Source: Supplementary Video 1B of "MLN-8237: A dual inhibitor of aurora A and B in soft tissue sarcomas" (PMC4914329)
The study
The authors treat sarcoma and other cancer cell lines with MLN-8237, a small molecule developed as an inhibitor of the mitotic kinase Aurora A, and compare what low (100 nM) and high (1000 nM) doses do to the cells.

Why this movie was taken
To follow individual living cells under the drug. Human HCT116 colon carcinoma cells were transiently transfected with GFP-histone 2B (green, marks chromatin; brightness varies between cells), then given MLN-8237, probably 1000 nM here (100 nM if this is Video 1A). Filming started after 18 h of treatment. Single panel; spinning disk confocal, 20x objective, 14 focal planes 6 µm apart, stated interval 5 min. The printed clock runs from 00:00 to 002:00:00, read as days:hours:minutes (about 48 h); many frames are duplicates. The green scale bar has no stated length.

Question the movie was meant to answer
What happens to the nuclei and to cell division in individual cells during continued exposure to this drug dose?

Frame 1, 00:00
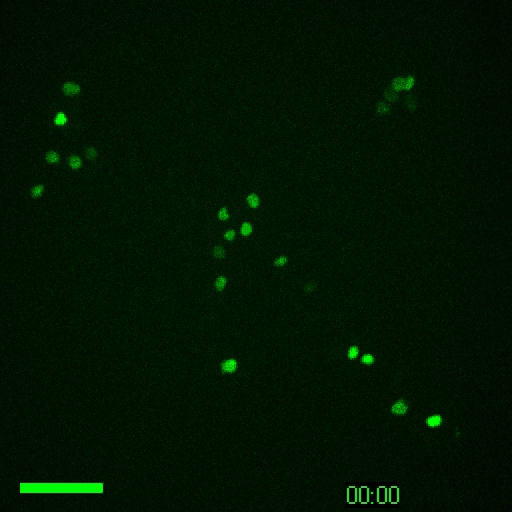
These are HCT116 colon carcinoma cells, a near-diploid line with functional p53 that divides roughly once a day when untreated. Only chromatin is visible, through GFP-histone 2B, so spindles and cell borders must be inferred. Normally Aurora A matures the centrosomes and helps build a bipolar spindle, while Aurora B corrects chromosome attachments and supports cytokinesis. MLN-8237 prefers Aurora A, and losing that kinase typically delays mitosis with faulty spindles. Near 1000 nM, other work indicates that it also inhibits Aurora B, so cells can leave mitosis without dividing and become polyploid. The movie asks which fate individual cells take.

Filming begins after 18 h in drug, so many cells have probably already attempted a mitosis; this is not an untreated baseline. About two dozen labelled nuclei lie in loose groups, most of them round or oval with diffuse chromatin, consistent with interphase. Their sizes differ only modestly, and no giant nucleus or clear anaphase is evident. A few small, intense nuclei could hold condensed mitotic or dying chromatin, but uneven transfection could equally explain their brightness. The joined pair in one cluster may be a lobed nucleus, a binucleate cell or two touching neighbours; a single frame at this resolution cannot decide.

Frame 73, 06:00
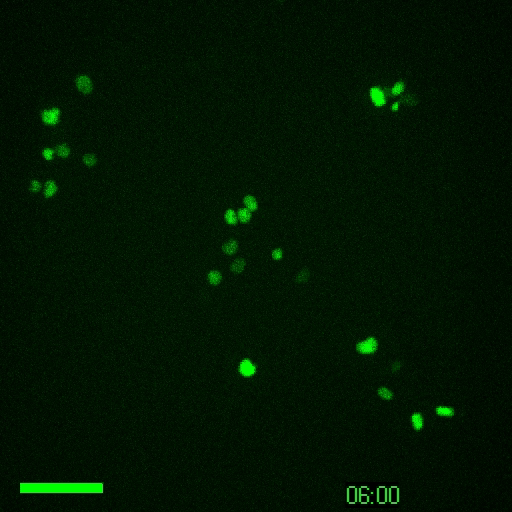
Cells in the same drug already take different routes, and none visibly divides. In the upper-right chain, a middle nucleus tightens into a short, bright bar by about 02:05 and holds it for some three hours. It then breaks between 05:00 and 05:30, leaving a small dense chromatin body. That fits chromosomes held in a prolonged mitosis that ends in death, though slow pyknosis could look similar. The nucleus beside it brightens and widens steadily, without compacting, so it is probably an interphase cell still accumulating the histone reporter.

In the upper left, the lowest nucleus contracts around 01:30, stays small and bright until about 02:50, then reopens by 03:45 as one larger nucleus, probably by mitotic slippage. The small, intense nucleus above it widens and becomes lobed without a separated partner, which may be late mitotic exit or interphase growth.

Contact and parting are not fusion and division. In the chain nearest the isolated pair, one apparent nucleus resolves by 01:50 into a dim, diffuse nucleus and a brighter, tighter one that lay over it; the dim one never condenses, so these are probably neighbours. The newly touching isolated pair may be the same.

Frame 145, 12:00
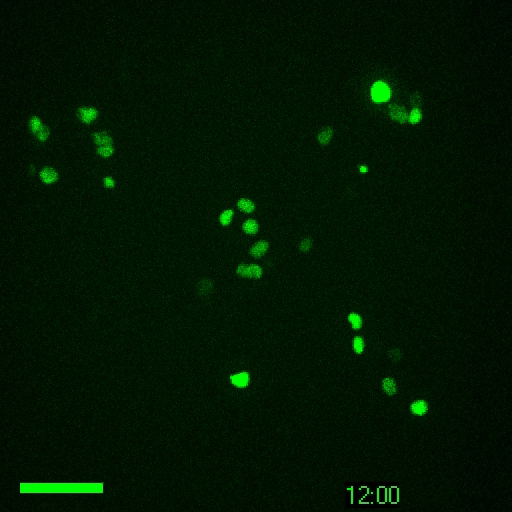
Most labelled cells remain in interphase, with no anaphase, but two now look mitotic. In the upper left, a dim nucleus shrinks to about half its area between 11:25 and 11:55 and brightens while keeping its total signal, as expected when chromosomes condense. In the central chain, one nucleus compacts by 06:55 and stays tight for about two hours, then broadens; this could be mitosis and slippage, but it slides over a dimmer neighbour from 08:45, so the lobed outline at 12:00 probably belongs to two nuclei.

The isolated pair overlaps into one mass at about 7 h and emerges as two nuclei with a visible gap, favouring neighbours.

The intense upper-right nucleus keeps growing broader and brighter as it rounds. Arrest or pyknosis would shrink chromatin, so continued reporter accumulation in an interphase nucleus fits better, although the saturated signal hides its texture. The small chromatin body drifts away from the chain, like apoptotic debris. At lower right, one nucleus narrows to a bright rod from about 08:00, then fades between 09:45 and 10:20 without fragmenting. An edge-on chromosome plate or a flattened nucleus could make the rod; detachment probably explains the loss.

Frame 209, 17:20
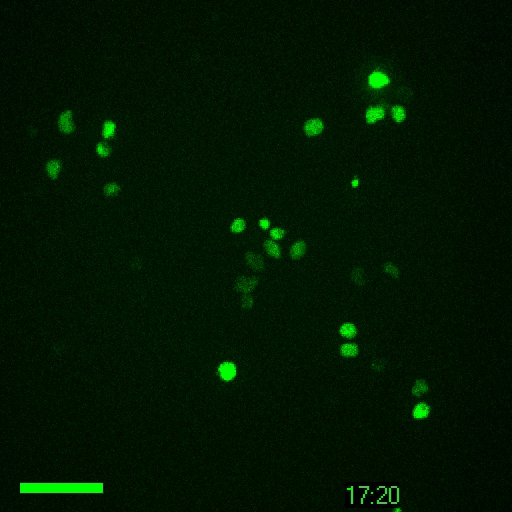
One cell leaves a long mitosis without dividing. The upper-left nucleus that condensed before 12:00 stays small and bright until about 15:05, then reopens by 15:45 into one indented nucleus of its former size. About three and a half hours of condensation followed by a single nucleus is a strong candidate for mitotic slippage. At lower right, the dim nucleus beside the bright one does the same faster, compacting from about 14:40, staying small at 16:25 and reopening by 17:20 with lobes.

In the central trio, the right-hand nucleus contracts at 15:55 and forms a plate-like bar by 16:15, like aligned chromosomes, yet it loosens from about 17:15 as one notched nucleus. The compact nucleus beside it at 17:20 is the trio's top cell, which shrank separately from about 16:40, so it is not a sister. Aligned chromosomes that never part suggest the fault lies in segregation, though a plate seen side-on is inferred from shape alone.

The lobed central-chain nucleus separates by 12:55 into two unequally bright nuclei, so overlap explains it. The lone nucleus near the upper-right cluster enlarges without dividing, perhaps by DNA replication or flattening. The intense upper-right nucleus draws in by 17:20, possibly entering mitosis.

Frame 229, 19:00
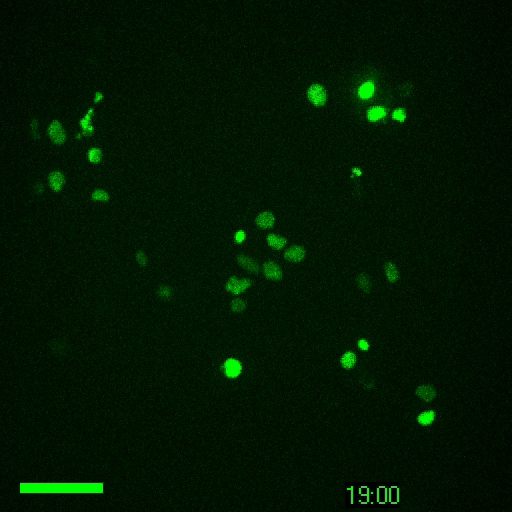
One cell in the upper left group is probably dying by apoptosis: its chromatin tightens into a compact mass at about 17:10, breaks into several pieces by 17:35, and by 18:45–19:00 these trail out in a strand. No two daughter masses form. So brief a compaction argues for collapse rather than a long mitotic arrest, though death from within a failed mitosis cannot be excluded.

Other cells still appear to enter mitosis. The upper nucleus of the lower-right pair becomes clumped by 17:55, then contracts into a small mass that persists at 19:00. A nucleus at the left of the central cluster and the right one of the upper-right trio condense around 18:45. Early pyknosis is the alternative; their fates will distinguish them.

In the central cluster, both compact nuclei of 17:20 re-expand by about 18:00, each as a single nucleus. The right-hand one, which had formed the plate, becomes broad and notched, as after slippage. The top one was compact for under an hour and re-forms with little distortion, so rounding up and flattening could explain it. The intense upper-right nucleus stays small and round, consistent with condensation, though saturation hides its structure.

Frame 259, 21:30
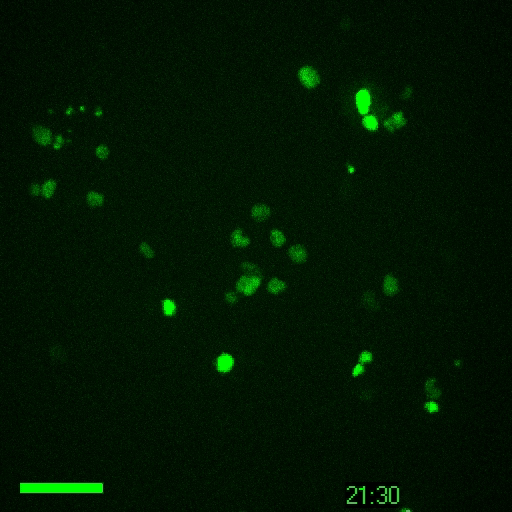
Several cells now complete what looks like mitosis without chromosome segregation. The condensed nucleus at the left of the central cluster loosens from about 19:25 and re-forms as one notched nucleus. The right cell of the upper-right trio stays compact, at times three-cornered, until about 20:30, then opens into a larger, lobed nucleus by 21:30. The upper nucleus of the lower-right pair also broadens again. Re-expansion argues against pyknosis and favours mitotic slippage: chromatin decondenses inside one irregular envelope, probably leaving a tetraploid cell. Chromatin alone cannot show ploidy, and combined Aurora A and B inhibition is only inferred.

New entries follow. In the pair farther right, the bright lower nucleus contracts from about 19:40 and keeps changing between two- and three-lobed compact shapes, as if its chromosomes cannot settle on one plate. The lower partner of the lower-right pair condenses by 21:05. The dim nucleus left of the central cluster differs: it brightens over hours without shrinking, so reporter accumulation or movement into the imaged depth is likelier than mitosis.

In the upper left, the fragmented nucleus scatters into separate bodies, confirming death. The intense upper-right nucleus enlarges and elongates from about 20:25, as after mitotic exit, though an overlapping neighbour could contribute.

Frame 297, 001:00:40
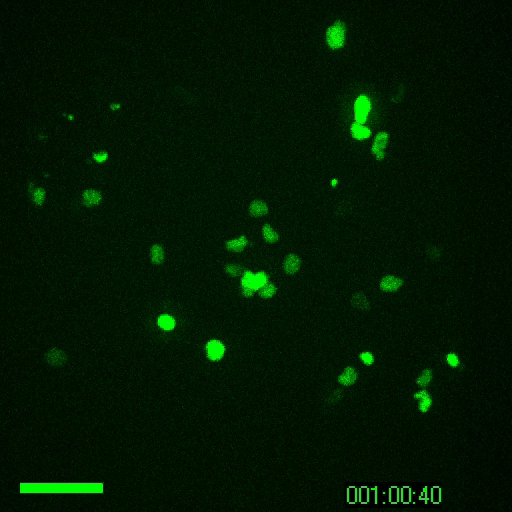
Two more cells seem to leave mitosis with their chromatin undivided. In the pair farther right, the lower nucleus stays condensed for a little over two hours from about 19:40, loosens by 22:35 and becomes strongly lobed by 00:40 on the second day. In the pair just nearer the central cluster, one compact nucleus opens into a horseshoe within about an hour, then settles as one broad, indented nucleus. Its partner stays compact, which argues against two sisters decondensing together. Slippage is likely: scattered chromosomes probably share one envelope that forms around their uneven outline. The notched central nucleus and the lobed upper-right one also remain single, so these shapes persist well beyond mitotic exit.

In the upper left, a round nucleus gathers dense chromatin into a crescent on one side from about 22:35 and keeps it for two hours without fragmenting. Marginated chromatin of early apoptosis or a cup-shaped nucleus seen side-on could look like this. The large nucleus beside the fragments turns ragged and fades from view, perhaps dying or detaching. A small body at the far right becomes a bright compact mass; mitosis, death or focus could explain it.

The topmost nucleus meets a faint neighbour, so its late elongation is not proof of growth; crowding similarly confuses the central multilobed mass.

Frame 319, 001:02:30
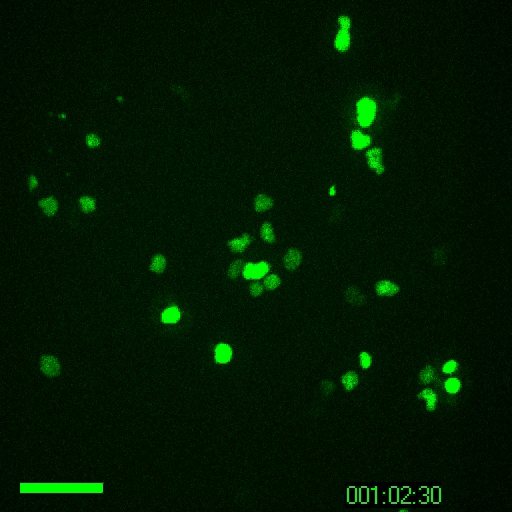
No chromosome segregation is seen, although a new pair of nuclei at the far right could be mistaken for daughters. A dim second body shows beside the compact bright nucleus from 00:40, tightens and brightens by 01:00, then keeps brightening and widening to 02:30. The first nucleus keeps its shape and all its signal as the second appears, and their combined signal rises severalfold. A dividing nucleus would share its histone between two halves, so a neighbour moving into the imaged depth, and perhaps still accumulating reporter, fits better. The bright halo around them is spread light from strong signal.

In the upper left, the crescent persists until about 02:05, then gives way within minutes to a round, even nucleus of ordinary size. Neither condensation nor breakup precedes the change, so a cup-shaped nucleus turning from side to face is a simple explanation, though chromatin rearrangement is possible.

The lobed nuclei elsewhere remain single. Crowded nuclei in the central cluster separate, while its multilobed mass remains ambiguous. The topmost nucleus narrows at a waist without first condensing, favouring overlapping neighbours. The shared dimming midway looks like imaging.

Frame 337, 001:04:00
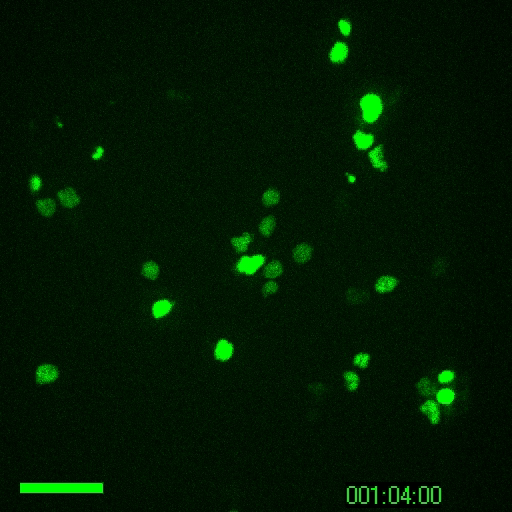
Cells in the drug are still condensing their chromatin and then reopening it without separating daughter masses. In the upper left, the right-hand nucleus of the lower group tightens and brightens around 02:45–03:00, then becomes one larger, dimmer nucleus by 03:30. That fits the end of a mitosis without segregation, probably slippage, although so brief a compaction could also be the cell rounding up and flattening. In the pair nearer the central cluster, the nucleus that had stayed compact loosens into a broader, indented one.

The upper-left nucleus that looked even at 02:30 shows its dense crescent again by 02:55 and becomes smaller and brighter by 04:00. Repeated switching between cap and disc fits one cup-shaped nucleus turning, but the shrinkage now makes a slow apoptotic condensation more likely; fragmentation would settle it.

The two far-right nuclei keep brightening side by side, as expected of separate neighbours. The topmost pair parts completely without prior condensation, strengthening the case for neighbours there too. In the central cluster, the multilobed mass covers its dim neighbour, so its outline still cannot be read as nuclear shape.

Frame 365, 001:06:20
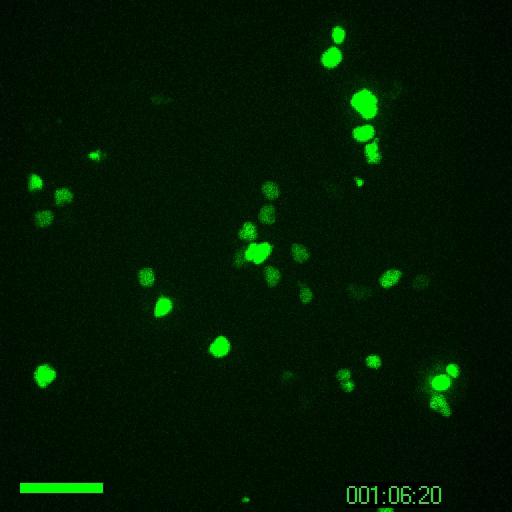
Nuclei that probably reformed after failed segregation are now reshaping without new mitoses. In the pair nearer the central cluster, the lower, indented nucleus narrows at its middle over about two hours into two small joined lobes. It never condenses first, so this is not anaphase; deepening lobulation, probably of an envelope rebuilt around scattered chromosomes, fits, although rotation or overlapping nuclei could mimic it. The lobed central nucleus and the notched one in the upper-right chain look rounder, so these outlines can change or look different as cells turn.

The bottom-left nucleus grows several times brighter between 02:30 and 06:20 while its area stays steady and then increases slightly. Condensing chromosomes would brighten by shrinking, so this is more likely continued reporter accumulation in a growing interphase nucleus. In the upper left, the small crescent-bearing nucleus has not re-expanded but is ragged and dimmer, favouring death over mitosis.

The two far-right nuclei remain separate. The bright central mass stays lobed as a dim neighbour emerges beside it, so that neighbour does not create the lobes, but two bright nuclei still could.

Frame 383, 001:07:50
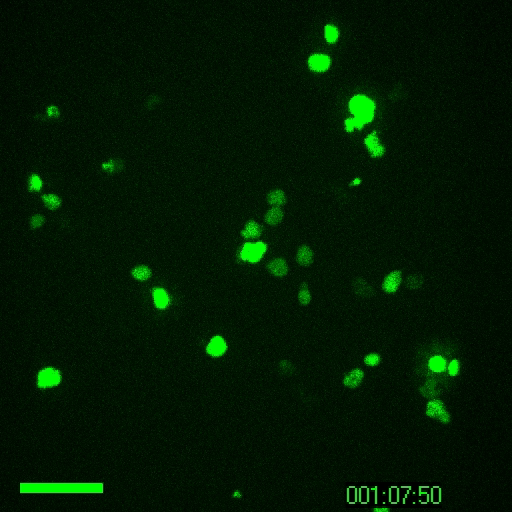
Another cell may be starting mitosis or dying in the upper-right chain. Its middle nucleus is a smooth oval at 06:20, meets the large bright mass by 07:05, and turns small and knobbly only by 07:50. That fits chromosome condensation or early apoptotic breakup, but part of it may lie hidden against the large mass. Re-expansion or scattering would tell them apart.

The bottom-left nucleus stays single and becomes still broader and brighter. Its growing area argues that it remains in interphase with its chromatin spread, probably in a large nucleus, although saturation hides the texture that would confirm this.

In the pair nearer the central cluster, the two lobes come back together as one oval nucleus by about 07:35. This weakens my reading of deepening lobulation: a turning lobed nucleus or two overlapping nuclei could do the same.

In the upper left, the ragged mass is now a bright clump beside a fainter haze, still favouring death, although the haze could be a dim neighbouring nucleus. A small ring-shaped body appears above it from about 07:05; marginated apoptotic chromatin is likely, though a mitotic chromosome ring is possible.

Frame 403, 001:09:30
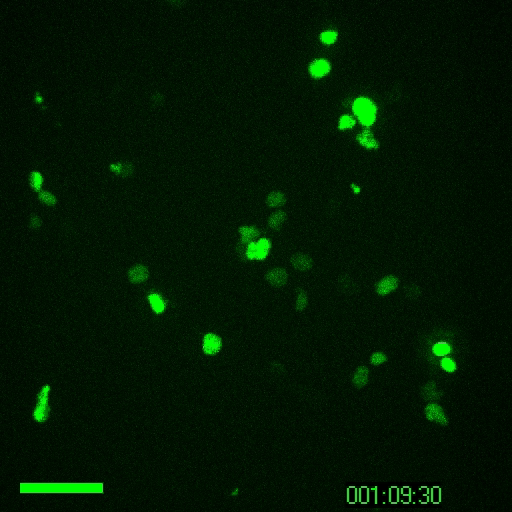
The bottom-left cell reshapes its chromatin abruptly, probably in an abnormal mitosis. Its broad nucleus contracts into a compact mass between about 08:05 and 08:15, lengthens by 08:55, and is a long, tapered rod by 09:15 that persists at 09:30. Contraction before stretching suggests condensed chromosomes being pulled along one axis without parting, as in an anaphase held by chromatin bridges. A large metaphase plate seen edge-on, a nucleus squeezed by cell movement, or a dying cell could look similar; separation or recoil should help distinguish them.

In the upper left, the ring-shaped body shrinks and breaks into small spots, favouring apoptosis over a mitotic ring. The middle nucleus of the upper-right chain parts from the large mass as one compact body, with neither scattering nor clear re-expansion yet.

The bright central mass, now partly clear of its neighbours, shows about four lobes, consistent with a multilobed nucleus or several packed together. The two far-right nuclei change their apparent sizes as they shift past each other, which fits separate cells turning or overlapping.

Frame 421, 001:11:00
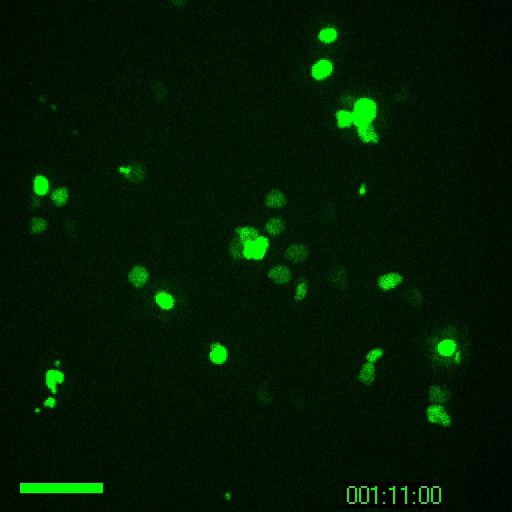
The bottom-left cell is probably dying. Its stretched chromatin draws into one main mass with a shrinking tail by 10:15, then breaks by 11:00 into an irregular mass and several unequal bodies. That favours apoptotic fragmentation over the bridged anaphase I proposed, although death may have followed a failed mitosis, or some pieces could be missegregated chromosomes. In the upper left, the remains of the ring-shaped body disperse into faint specks, consistent with late apoptotic debris.

The lone nucleus between that bottom-left cell and the central cluster condenses abruptly. It is broad and grainy at 10:35, a dense crescent at 10:45, and a compact bright mass with a dimmer cap at 11:00. Mitotic entry is plausible, but early apoptosis could begin this way.

Of the two far-right nuclei, the lower one dwindles beside its neighbour to a thin sliver after 10:15. It may have slid above or below the other nucleus, or be dying; nothing here shows that the two fused. The upper-right middle nucleus touches the large mass again, leaving its fate unresolved.

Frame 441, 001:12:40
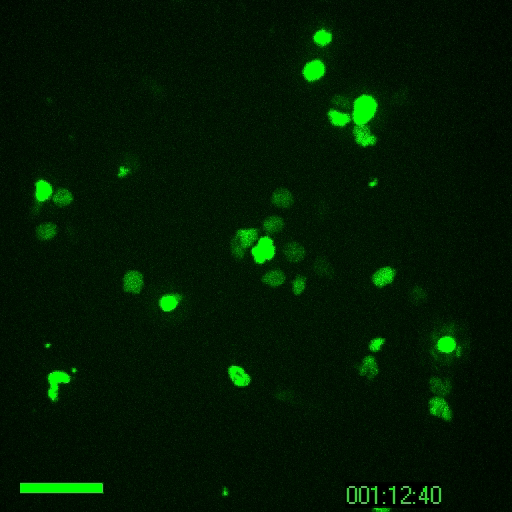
The lone cell between the bottom-left cell and the central cluster now looks mitotic rather than apoptotic. Its condensed chromatin stays in one body for over an hour, turns three-armed by about 12:20, then becomes an oval loop with a dimmer centre at 12:40. Three arms suggest chromosomes pulled toward more than two poles, as in other cells with faulty or extra centrosomes. The loop could be chromosomes arranged around a spindle, or a doughnut-shaped nucleus re-forming after slippage. The cell moves and may rotate, so one object seen from different sides is also possible. No daughters separate and nothing scatters so far.

The bottom-left fragments rearrange without rounding into nuclei, consistent with death. The bright central mass pulls clear of its dimmer neighbours and keeps three or four lobes, so the lobes belong to it, whether one multilobed nucleus or several packed together. The dwindling far-right nucleus is at most a faint sliver beside its neighbour, its fate unresolved.

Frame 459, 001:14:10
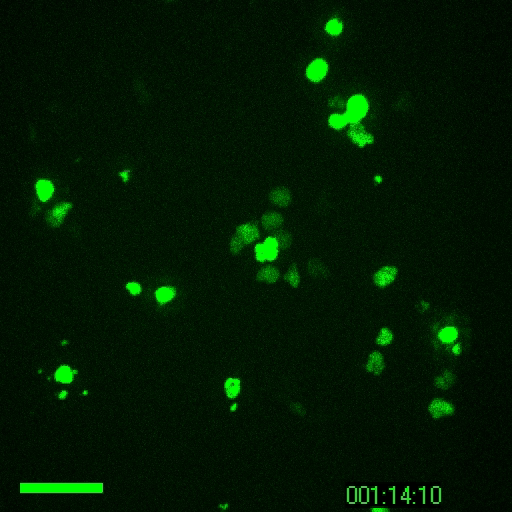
Cells are still entering mitosis more than two days into treatment. The dim nucleus left of the central cluster, beside its bright neighbour, stays broad until 12:55, collapses to a small, bright mass by 13:10 and remains compact an hour later without dividing or scattering. That speed fits mitotic condensation, though early apoptosis remains possible. A faint nucleus above the far-right cells shrinks as abruptly around 13:55.

The looped chromatin below them has now stayed condensed for over three hours, which favours prolonged mitosis over a re-forming nucleus. It becomes three-armed again at 13:40, stretches at 13:55, then leaves a small body apart from the ring at 14:10. This is not equal segregation: probably a few chromosomes have been pulled away on a faulty spindle, although it could be the first apoptotic fragment.

In the bottom-left cell, chromatin rounds into one mass amid scattered specks, supporting death. The far-right sliver appears as a small separate body beside its partner, further evidence against fusion.

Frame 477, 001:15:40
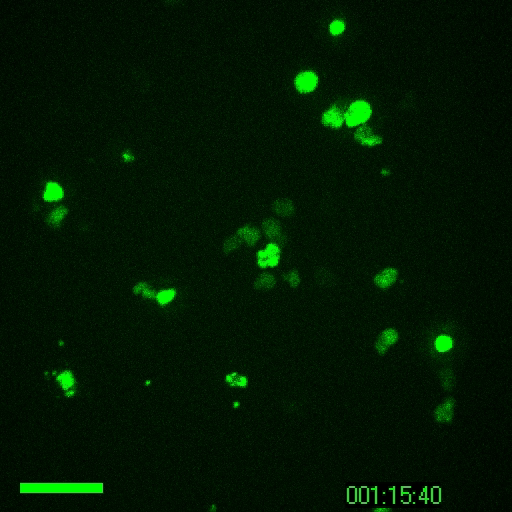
Two condensed cells now appear to leave mitosis without separating daughters. The cell left of the central cluster keeps its chromatin compact until about 14:55, then loosens over roughly half an hour into a dim, lobed chain beside its bright neighbour. Death would not normally reopen chromatin this way, so slippage after about two hours of condensation is likely, although the lobes could be separate nuclei within one cell. The compact upper-right nucleus also broadens and dims, weakening early apoptosis, though a faint neighbour overlaps it.

The looped cell behaves differently: its chromatin breaks into several dense clumps around gaps, with the small body still apart, and none has clearly decondensed. Scattered chromosomes or early fragmentation could explain this.

The bright central mass now resolves into about four lobes, consistent with a multilobed nucleus or several micronuclei. The faint body I proposed as entering mitosis above the far-right cells drifts away and dwindles, so debris is likelier. The far-right sliver disappears by 14:40, by death, overlap or loss of focus.

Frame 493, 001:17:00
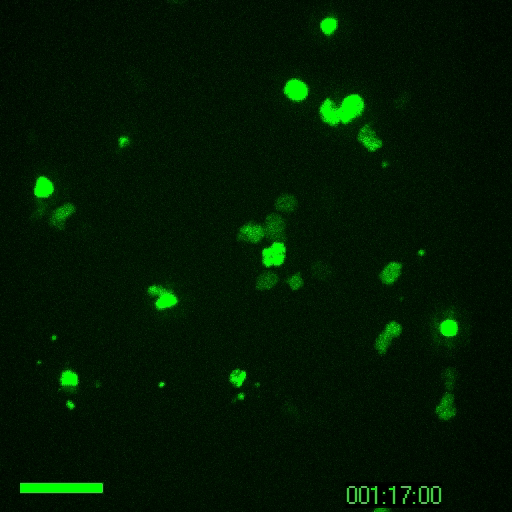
The looped cell makes what looks like a failed attempt to part its chromosomes. From about 16:05 to 16:25 its clumped chromatin draws into two unequal masses joined by a stretched strand, then recoils by 16:40 into one small, dense mass with several specks around it. Tangled or wrongly attached chromosomes resisting the spindle could stretch and recoil this way. The loss of small bodies without any re-expansion nevertheless favours apoptotic breakup, probably after its long mitotic delay. The bottom-left remains likewise tighten into one mass with scattered pieces.

The cell left of the central cluster keeps dim, lobed chromatin as it moves against its bright neighbour, supporting mitotic exit. The four-lobed central mass is unchanged, as expected of a lasting multilobed or micronucleated state. In the upper-right chain, the nucleus left of the large mass brightens and becomes deeply notched; reshaping, rotation or overlap could explain this. At lower right, the two nuclei of the pair nearer the central cluster, in contact since about 14:25, lie partly over each other and read as one two-lobed body. Both were separate and uncondensed beforehand, so this is neither anaphase nor a new lobed nucleus.

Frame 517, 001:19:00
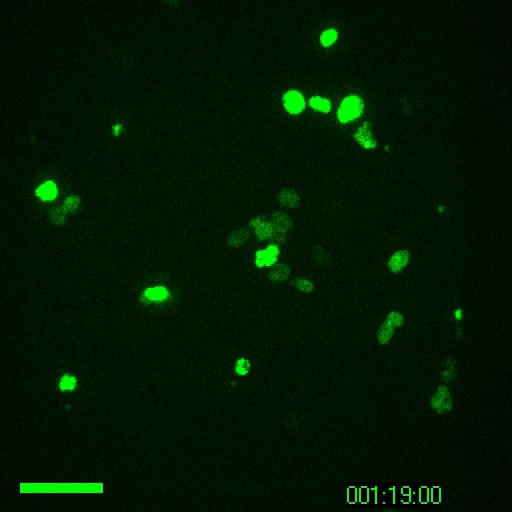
The bright far-right nucleus drops from view without the breakup expected of apoptosis. It stays round and intense until about 18:20, then dwindles within 40 minutes to a small bright remnant with a faint speck below. Nothing scatters or separates, so movement out of the imaged depth or detachment is at least as likely as rapid pyknosis, and its fate is open.

In the upper-right chain, the notched nucleus narrows and pulls away from the large mass, becoming a short, dense bar by 18:40. That could be chromosomes condensing into a plate seen edge-on, but early death or simple rotation is also possible.

The formerly looped cell keeps a small, dense mass with gaps and has lost most nearby specks, supporting death. The four-lobed central mass persists, so a multilobed state can last many hours. The overlapping pair at lower right stays together as two rounded outlines. Paired dim nuclei emerging in the central and upper-left groups never condensed first, so they are probably overlapping neighbours parting.

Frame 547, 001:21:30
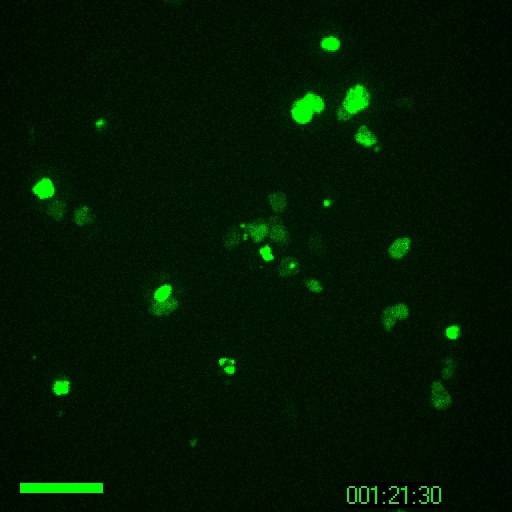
The multilobed cell in the central cluster probably dies by apoptosis, so its abnormal nucleus did not guarantee long-term survival. Its four lobes, still distinct at 19:00, draw into one smooth compact oval by 19:15 and a dense mass capped by a dimmer haze by 19:50. By 20:15 a small mass remains, with bright bodies around it that spread among neighbouring nuclei without re-expanding. Mitotic entry could explain the contraction, and death from mitosis remains possible, but not the wide scattering of chromatin. The spot later over a dim neighbour may be debris lying on it or taken up by it.

The cell left of this cluster now shows a broad, diffuse nucleus as its bright neighbour shifts, supporting mitotic exit. In the upper-right chain, the dense bar rejoins the round nucleus on its far side and looks broader, making a sustained metaphase plate less likely. The far-right nucleus vanishes, then returns bright and rounded by 21:30, so it was not pyknotic; movement through the imaged depth explains its apparent shrinkage.

